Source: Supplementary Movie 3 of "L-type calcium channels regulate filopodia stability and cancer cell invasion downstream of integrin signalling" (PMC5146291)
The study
The authors study filopodia, thin actin-rich finger-like protrusions, in cultured human cancer cells. They use live imaging, drugs and gene silencing to test what controls filopodia formation and lifetime, and whether calcium is involved.

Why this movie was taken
It is part of the basic description of calcium in filopodia, with no drug mentioned in the caption. MDA-MB-231 breast cancer cells on fibronectin transiently express MYO10-mCherry (labelled MYO10-RFP in the frames), a motor protein that induces filopodia and gathers at their tips; some MYO10 spots can also lie inside the cell. They also express the calcium probe GCaMP6s, which is brighter when calcium rises. Left: MYO10, grey. Middle: calcium probe, grey. Right: merge, MYO10 red and calcium probe green. TIRF microscopy, which images only the layer near the glass, 100x objective, one frame every 5 s, printed clock 0 to 285 s. Scale bar 20 µm.

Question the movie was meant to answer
How long do individual MYO10 spots at filopodia tips last, what is the calcium probe signal at them, and is there any relation between the two?

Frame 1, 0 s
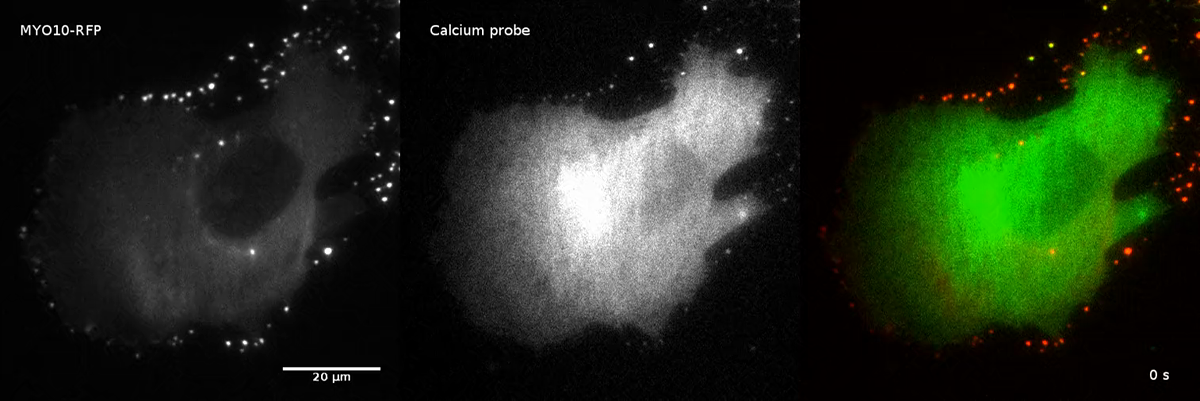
This MDA-MB-231 cell is spread on fibronectin and has built many filopodia, whose tips are marked by MYO10. In other work, this motor gathers at the growing ends of bundled actin, binds integrins and helps activate them at the tip, though it may not be needed to carry them there (PMC8456781), so a tip spot marks where a filopodium can extend and probe or adhere to the matrix. Here MYO10 spots ring the cell just beyond its edge, densest along the upper margin and near the nuclear end; the shafts are too thin and dim to follow. A few spots lie over the cell body, near the nucleus, and need not be filopodial tips.

GCaMP6s fills the cytoplasm, and the nucleus appears as a dimmer oval. The brightest patch, beside the nucleus, could be raised calcium, but in TIRF it could equally be more probe close to the glass.

The tips already differ. A few near the upper protrusion have strong probe signal, while most, including bright MYO10 tips along the upper and lower edges, have little. Probe signal therefore does not simply scale with MYO10, which argues against bleed-through as the whole explanation. Calcium may enter locally at some tips, but one frame cannot separate that from local probe amount. The experiment now asks how long each tip lasts and whether its calcium signal relates to that lifetime.

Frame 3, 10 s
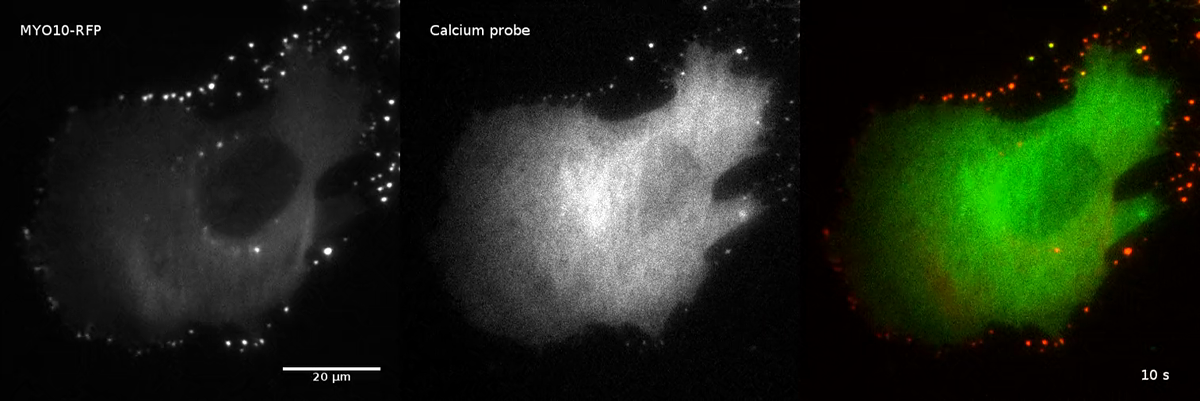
The cell is clearing calcium from the cytoplasm beside its nucleus. The GCaMP6s patch there stays intense to 5 s, then fades sharply by 10 s, while the cell outline holds still and MYO10 background in the same region shows no matching drop. This revises the earlier uncertainty: extra probe near the glass alone would not fade so quickly, so the patch was probably largely a calcium rise already under way at 0 s. Its source is unseen; release from the endoplasmic reticulum, followed by pumping back into it or out of the cell, is a reasonable guess. The patch was saturated at first, so an earlier decline could be hidden.

The filopodia do not follow this drop. Most MYO10 tip spots persist, and the few probe-bright tips near the upper protrusion stay bright, suggesting that their signal is set locally, by calcium or by probe amount. A MYO10 spot below the nucleus shifts about 1 µm, consistent with an intracellular pool.

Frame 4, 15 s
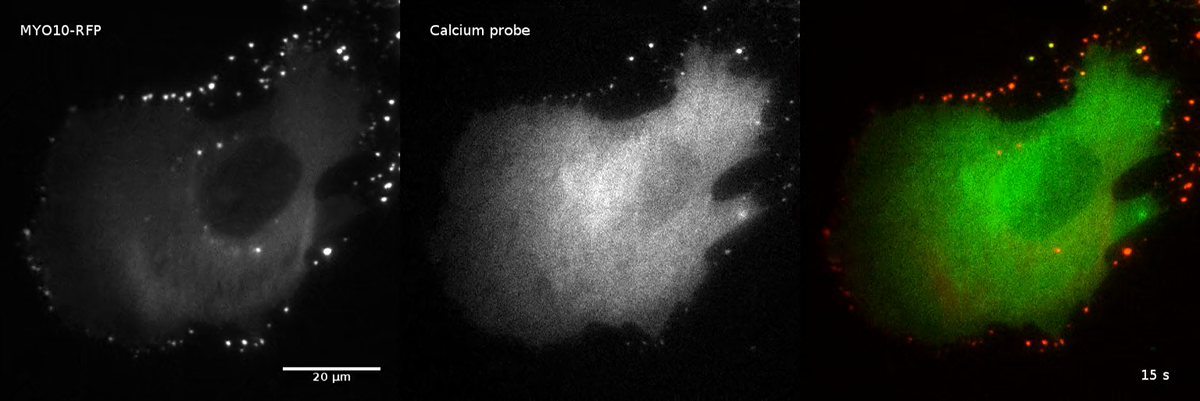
The cell is now lowering its calcium almost everywhere, not only beside its nucleus. The intense core of the GCaMP6s patch fades again and blends into a broad, weaker zone reaching the upper nuclear edge. The lower cell body and upper protrusion, which had barely dimmed up to 10 s, also lose about a tenth of their signal by 15 s, while MYO10 and the cell outline hold still. A fall that starts in the brightest region and then becomes cell-wide fits calcium spreading out while pumps in the endoplasmic reticulum and plasma membrane remove it; these agents are not seen. What remains beside the nucleus may be leftover calcium or simply more probe near the glass.

The filopodia still do not follow the cell body. Most MYO10 tip spots stay in place, the probe-bright tips near the upper protrusion persist, and so does the bright probe spot in the small protrusion beyond the nucleus. Tips with strong and weak probe signal have both lasted these 15 s, so it is too early to link signal to lifetime.

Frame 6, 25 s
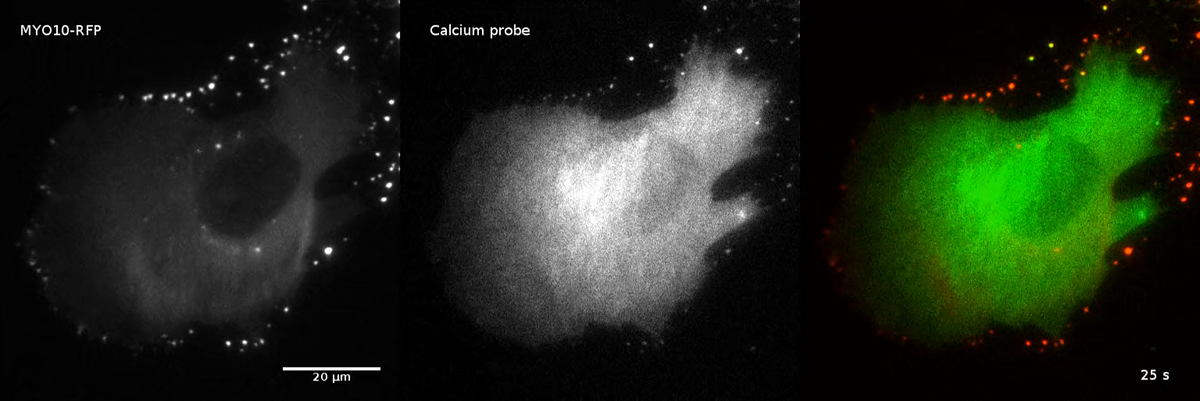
The cell is raising its calcium again. The GCaMP6s zone beside the nucleus brightens by 20 s. By 25 s it is stronger, and the lower cell body and upper protrusion have brightened too, while the diffuse MYO10 signal shows no matching rise and the outline holds still. The low level at 15 s was thus a trough between two rises. Repeated release from the endoplasmic reticulum, with calcium priming further release, is a plausible cause, but one return does not establish a rhythm. Extra probe near the glass may still exaggerate the perinuclear zone.

Most filopodial tips show no comparable step in probe signal, and the bright and weak ones along the upper margin persist, so their signal still appears locally set. One far-left tip dims in MYO10. Over the cell body, a spot beside the upper nucleus fades and the one below it weakens; these probably intracellular pools may be leaving the TIRF layer or dispersing, so they should not count as filopodial lifetimes.

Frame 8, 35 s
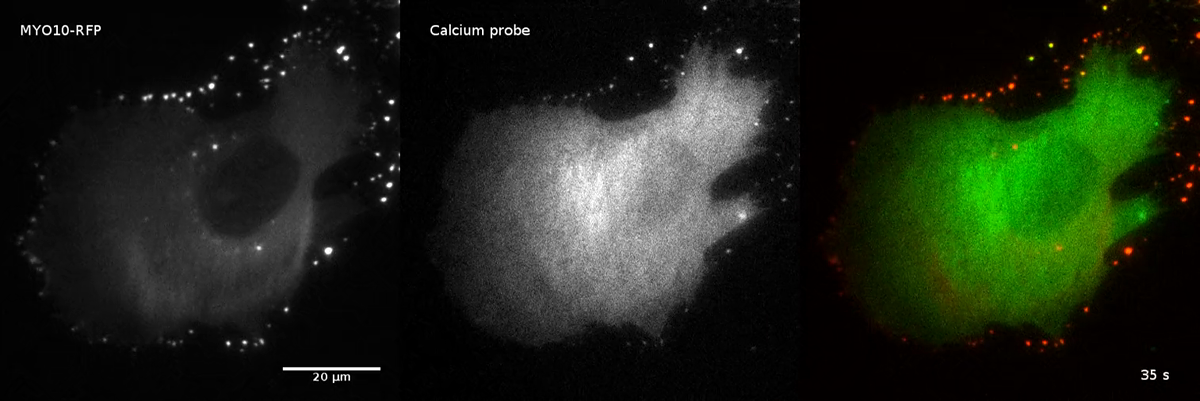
The cell's second calcium rise peaks and then collapses. GCaMP6s beside the nucleus becomes more intense and compact by 30 s, then drops sharply by 35 s, leaving a weaker zone along the nuclear edge. The fall is cell-wide: the lower cell body and upper protrusion lose about a tenth of their signal in the same 5 s. It is about twice as deep at the upper, outer part of the perinuclear patch, so the strongest swing stays perinuclear, though saturation hides part of it. This repeats the earlier fall roughly 25 s later, which fits a recurring release region, probably endoplasmic reticulum, followed by pumping, buffering and diffusion. Two peaks still do not establish a rhythm.

The filopodia again do not follow. Most MYO10 tip spots persist, and the probe-bright tips near the upper protrusion stay bright through both peak and fall, though saturation could hide small changes in them. Bright and weak tips have both now survived 35 s. Near the nuclear end, two neighbouring probe-weak tips join into one stronger MYO10 spot at 30 s, perhaps as their filopodia come together.

Over the cell body, the MYO10 spot beside the upper nucleus is back by 30 s, and the one below the nucleus dims and then recovers, so their earlier fading was reversible and favours movement through the TIRF layer over dispersal.

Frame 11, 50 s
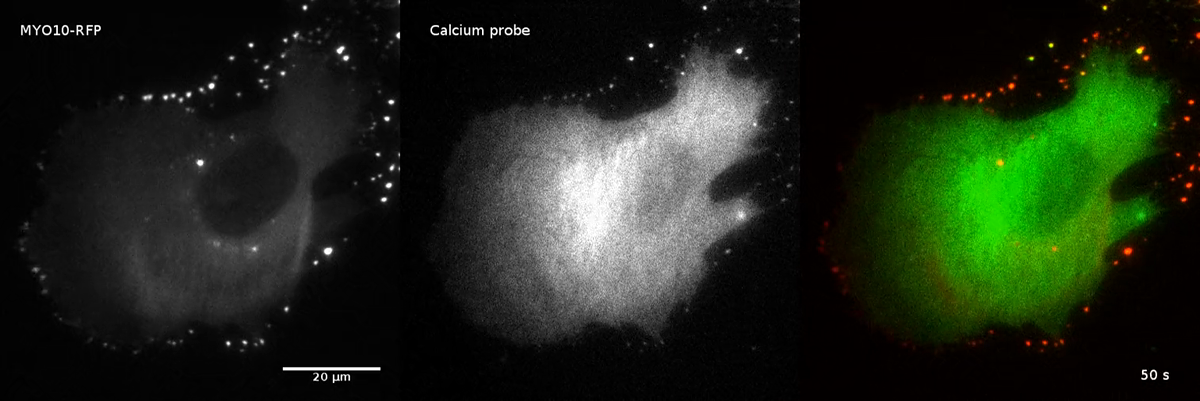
The cell is raising calcium for a third time, and this rise is centred lower than the last. GCaMP6s stays low at 40 s beside the nucleus, brightens and widens by 45 s and becomes intense along the nuclear flank by 50 s. The lower cell body brightens by about a quarter between 40 and 50 s, at least as much in proportion as the saturating perinuclear zone. The upper protrusion had already brightened at 40 s and gains little more, while diffuse MYO10 shows no matching rise. Calcium therefore rises across much of the cell, but its focus moves from pulse to pulse. Repeated release, perhaps from endoplasmic reticulum that refills between pulses, would fit. The last peak was near 30 s and this one may not be complete, so the spacing is still uncertain.

Most filopodial tips persist, and the probe-bright pair near the upper protrusion shows no clear step with the rise. Both bright and weak tips have now lasted 50 s, so a link to lifetime remains untested.

Beside the upper nucleus, both MYO10 spots are still present at 40 s. At 45 s the upper one is gone and the lower one is more than twice as bright. These intracellular pools may have merged, or one left the TIRF layer as the other entered it more fully.

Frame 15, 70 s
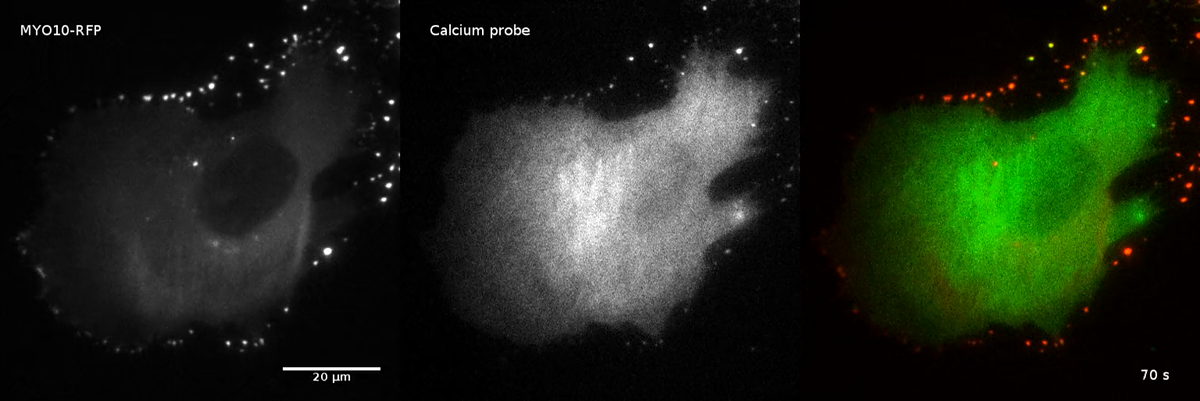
The cell is bringing its third calcium rise down slowly and unevenly, instead of collapsing as it did after the second. GCaMP6s beside the nucleus stays intense to 55 s, drops slightly by 60 s, recovers at 65 s and is weaker again at 70 s, still above the earlier troughs. The upper protrusion dims steadily from 55 s and does not share the 65 s rebound. Clearance is probably competing with further small, local releases, perhaps from endoplasmic reticulum; the rebound is modest, so it need not be a fourth pulse. With peaks near the start, 30 s and 50–55 s, the activity looks irregular rather than clock-like. Dark streaks within the bright zone persist, and may be organelles excluding probe.

Most filopodial tips persist, and the probe-bright pair near the upper protrusion shows no matching fall. Bright and weak tips have both lasted 70 s, leaving the lifetime question open. Over the cell body, the MYO10 spot below the nucleus, bright until 50 s, is lost from 55 s. A separate faint spot above the nucleus flickers from 50 s, consistent with a mobile intracellular pool.

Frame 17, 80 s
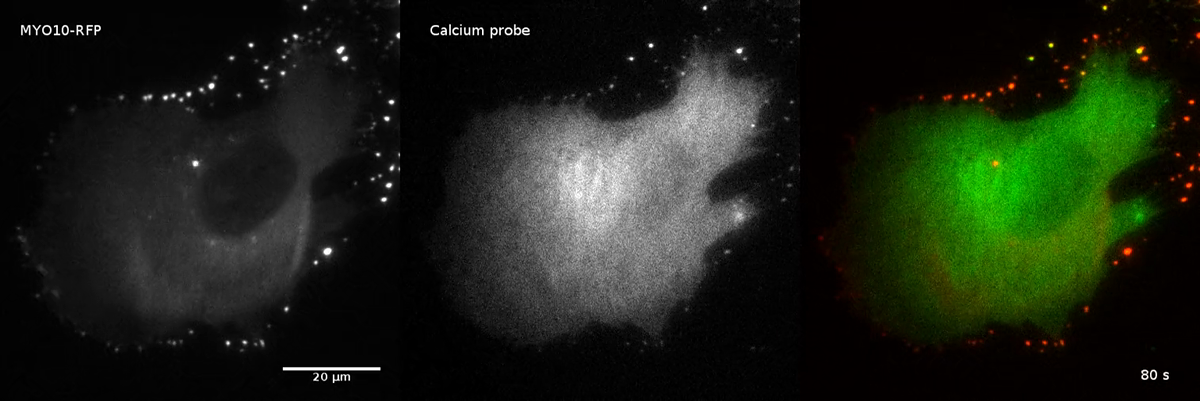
The cell is still bringing down its third calcium rise, most strongly in its lower part. Between 70 and 80 s GCaMP6s falls by about a fifth in the lower cell body and the lower perinuclear zone, while the upper nuclear flank holds to 75 s and then only begins to dim, leaving the strongest signal there as a shorter patch. The outline holds still. Diffuse MYO10 shows no matching retreat, which argues against the cell lifting from the glass. The part that rose most in this pulse falls most, so calcium may be cleared sooner there, or weak release may continue near the upper flank.

The filopodia do not follow: most tips persist, including the probe-bright pair near the upper protrusion and nearly all of the probe-weak row along the upper edge, all now 80 s old or more. The far-left edge behaves differently. Of the nine MYO10 spots that could be followed there from the start, all with very little probe signal, eight are gone or have moved on, and others have taken their place. At the nuclear end, the joined tip has about doubled its probe signal since the start with MYO10 almost steady since 35 s, the first slow change at a single tip.

Over the cell body, the MYO10 spot beside the upper nucleus brightens again by 75 s while a fainter one above it disappears by 80 s, as expected of a mobile intracellular pool.

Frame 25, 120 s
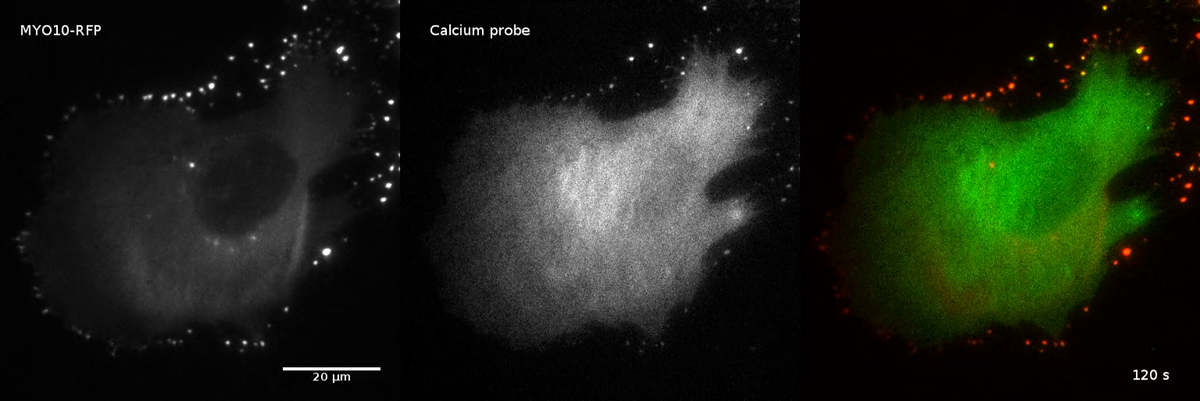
The cell raises calcium beside its nucleus a fourth time, more weakly and more locally than before. The GCaMP6s zone strengthens slightly to 95 s, peaks and extends back down the nuclear flank at 100 s, then drops by 105 s and settles into a fainter, broader patch by 120 s; the rest of the cell hardly changes. The lower flank, which had dimmed by 75 s, can therefore still respond. With peaks near the start, 30, 50–55 and 100 s, the pulses remain irregular. A partly refilled endoplasmic reticulum store could explain a weaker, later pulse, but that is a guess.

The filopodia still do not follow: the probe-bright pair near the upper protrusion and nearly all of the probe-weak upper row reach 120 s, so long-lived tips need no strong calcium signal. Two tips change on their own schedule. The joined tip at the nuclear end keeps gaining probe signal, now about three times its starting level, with MYO10 steady, so calcium or probe is building up there. A tip beside the upper protrusion steps up at 110–115 s in probe and MYO10 together, which need mean only that more of the tip lies near the glass. The small protrusion has drawn back about 2 µm since the start, while the MYO10 spots beyond it have barely moved.

Beside the upper nucleus, the MYO10 spot weakens at 90–100 s, almost vanishes at 110 s and is back by 115 s, as a mobile pool would.

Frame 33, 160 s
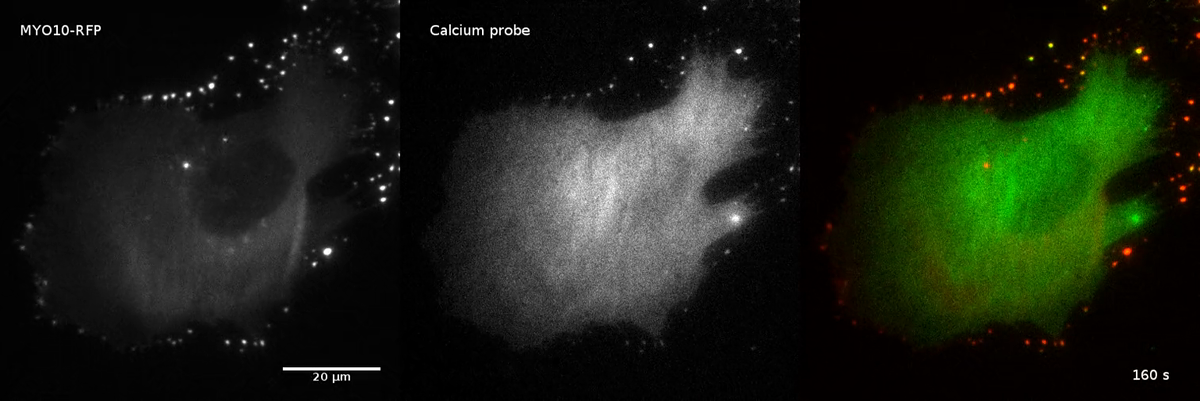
The cell makes a fifth, weak calcium rise beside its nucleus and in the lower cell body, followed by a separate signal in the small protrusion beyond the nucleus. The perinuclear GCaMP6s zone stays low to 135 s, brightens by about a tenth at 140–145 s, then narrows to a streak near the nuclear edge and fades by 160 s. The streaks no longer brighten together, so fixed organelles excluding probe cannot be the whole pattern; release or clearance probably also varies locally.

The small protrusion brightens as a whole for a single frame at 150 s, by about a fifth. Its compact spot strengthens in that frame and peaks at 160 s, while the perinuclear zone declines. No distinct MYO10 spot coincides with it, so it is not evidently a filopodial tip. Local calcium entry or release is plausible, but probe gathering or membrane moving closer to the glass could also explain it.

The probe-bright pair and nearly all of the probe-weak upper row reach 160 s. Single tips change independently: a probe-bearing tip beside the upper protrusion, raised since about 110 s, peaks near 145 s and is back to its earlier level by 155 s with MYO10 steady, while the joined tip at the nuclear end climbs to about five times its starting signal. MYO10 amount alone does not explain these changes, so tips appear to set calcium or probe level for themselves. The intracellular MYO10 spot fades at 135–140 s and is back by 155 s.

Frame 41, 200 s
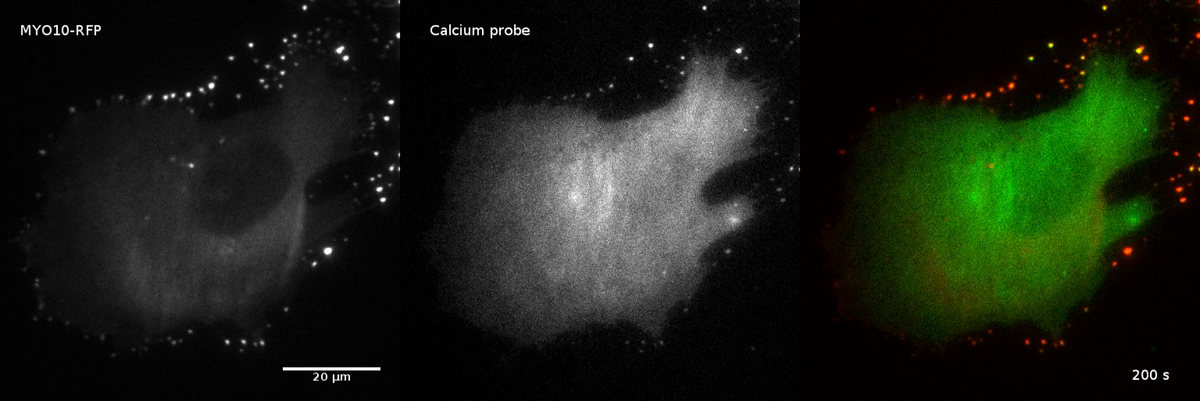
The cell shows a brief calcium rise away from the nucleus, while its usual perinuclear zone stays moderately raised without a clear new pulse. At 185 s, a GCaMP6s patch about 7 µm wide appears in the lower cell body on the side away from the small protrusion, more than doubling the local signal; it is absent at 180 s and gone by 190 s. Diffuse MYO10 shows no matching patch, so cell movement toward the glass is unlikely. A burst from endoplasmic reticulum channels that fails to spread would fit, as would brief entry through the plasma membrane. In other cells, release from one channel cluster raises the signal by about half for tens of milliseconds (PMC9996433), so several clusters may have opened here, although different probes compare poorly. Strong rises are therefore not confined to the nuclear flank.

Beside the nucleus, a compact probe spot holds its place and stands out at 200 s as the neighbouring streak weakens. The small protrusion's probe spot is back to its earlier level by 190 s, so its brightening was transient.

The filopodia again do not follow: the probe-bright pair and most of the probe-weak upper row reach 200 s, and the joined tip at the nuclear end stops gaining and holds its raised signal. Some probe-weak tips along the far edge weaken in MYO10, but this may reverse.

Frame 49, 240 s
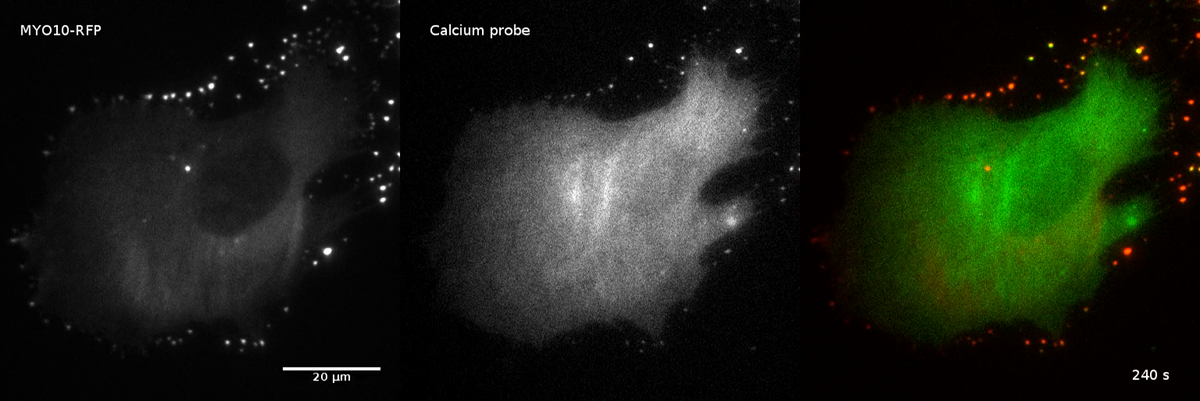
The cell makes two further low calcium rises, near 210 and 230 s, instead of another large pulse. GCaMP6s beside the nucleus climbs by roughly a tenth each time and falls back by 215 s and by 240 s. The changes are small but spread across much of the cell body, and diffuse MYO10 shows none. They are close to the usual flicker of this cell, so weak cell-wide release is probable rather than certain. The zone now resolves into two parallel streaks with a darker gap between them, and both keep their positions. The compact spot on the outer streak is strongest at 230–235 s, with the second rise. A fixed pattern whose level changes fits organelles or uneven membrane contact shaping how much probe lies near the glass, with calcium modulating it.

The filopodia remain independent: the probe-bright pair and most of the probe-weak upper row reach 240 s, and the tip at the nuclear end holds its raised signal. At the far-left edge, a probe-weak MYO10 tip pushes out beyond its neighbours by 215 s and remains at 240 s, while neighbouring spots shift or fade. Short-lived tips are thus concentrated at this edge, where probe signal is also weak, so region and calcium cannot be separated here. The intracellular MYO10 spot beside the upper nucleus brightens by 215 s and mostly stays bright, dimming briefly at 220 s.

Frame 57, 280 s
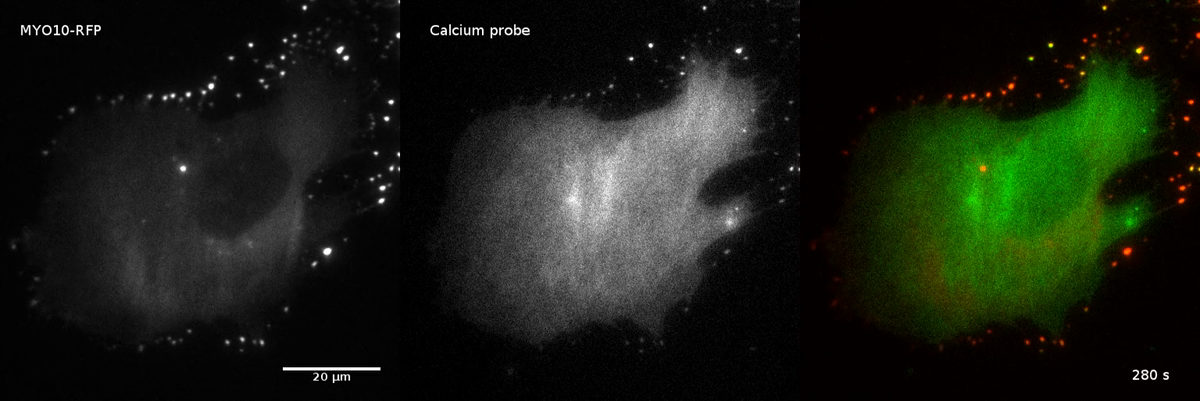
The cell keeps calcium beside its nucleus at a low, flickering level, with no further large pulse. The two GCaMP6s streaks are weak at 245 s, recover gradually to 265 s, dip at 270 s, return at 275 s and ease again at 280 s, all changes of a few percent. The compact spot on the outer streak holds its place, suggesting a fixed site of weak release or simply more probe there. Since the early pulses, release has probably shifted to a low level, perhaps because the stores are less full. In the small protrusion, a fine second probe point that had nearly faded at 255–260 s is clear again by 265 s and brightens to 280 s, without a clear MYO10 partner.

The probe-bright pair and most of the probe-weak upper row reach 280 s, so their lifetimes exceed the recording. At the far-left edge, the MYO10 tip that had pushed out draws into a curved line by 250 s and fades by 270 s, as if its filopodium bent over and collapsed; a compact spot stands near the same place at 280 s, perhaps a new or re-formed tip. The clearest losses involve probe-weak tips, so a link between strong signal and longer life remains possible, but tips with more probe also carry more MYO10, and so few probe-bright tips cannot establish it.

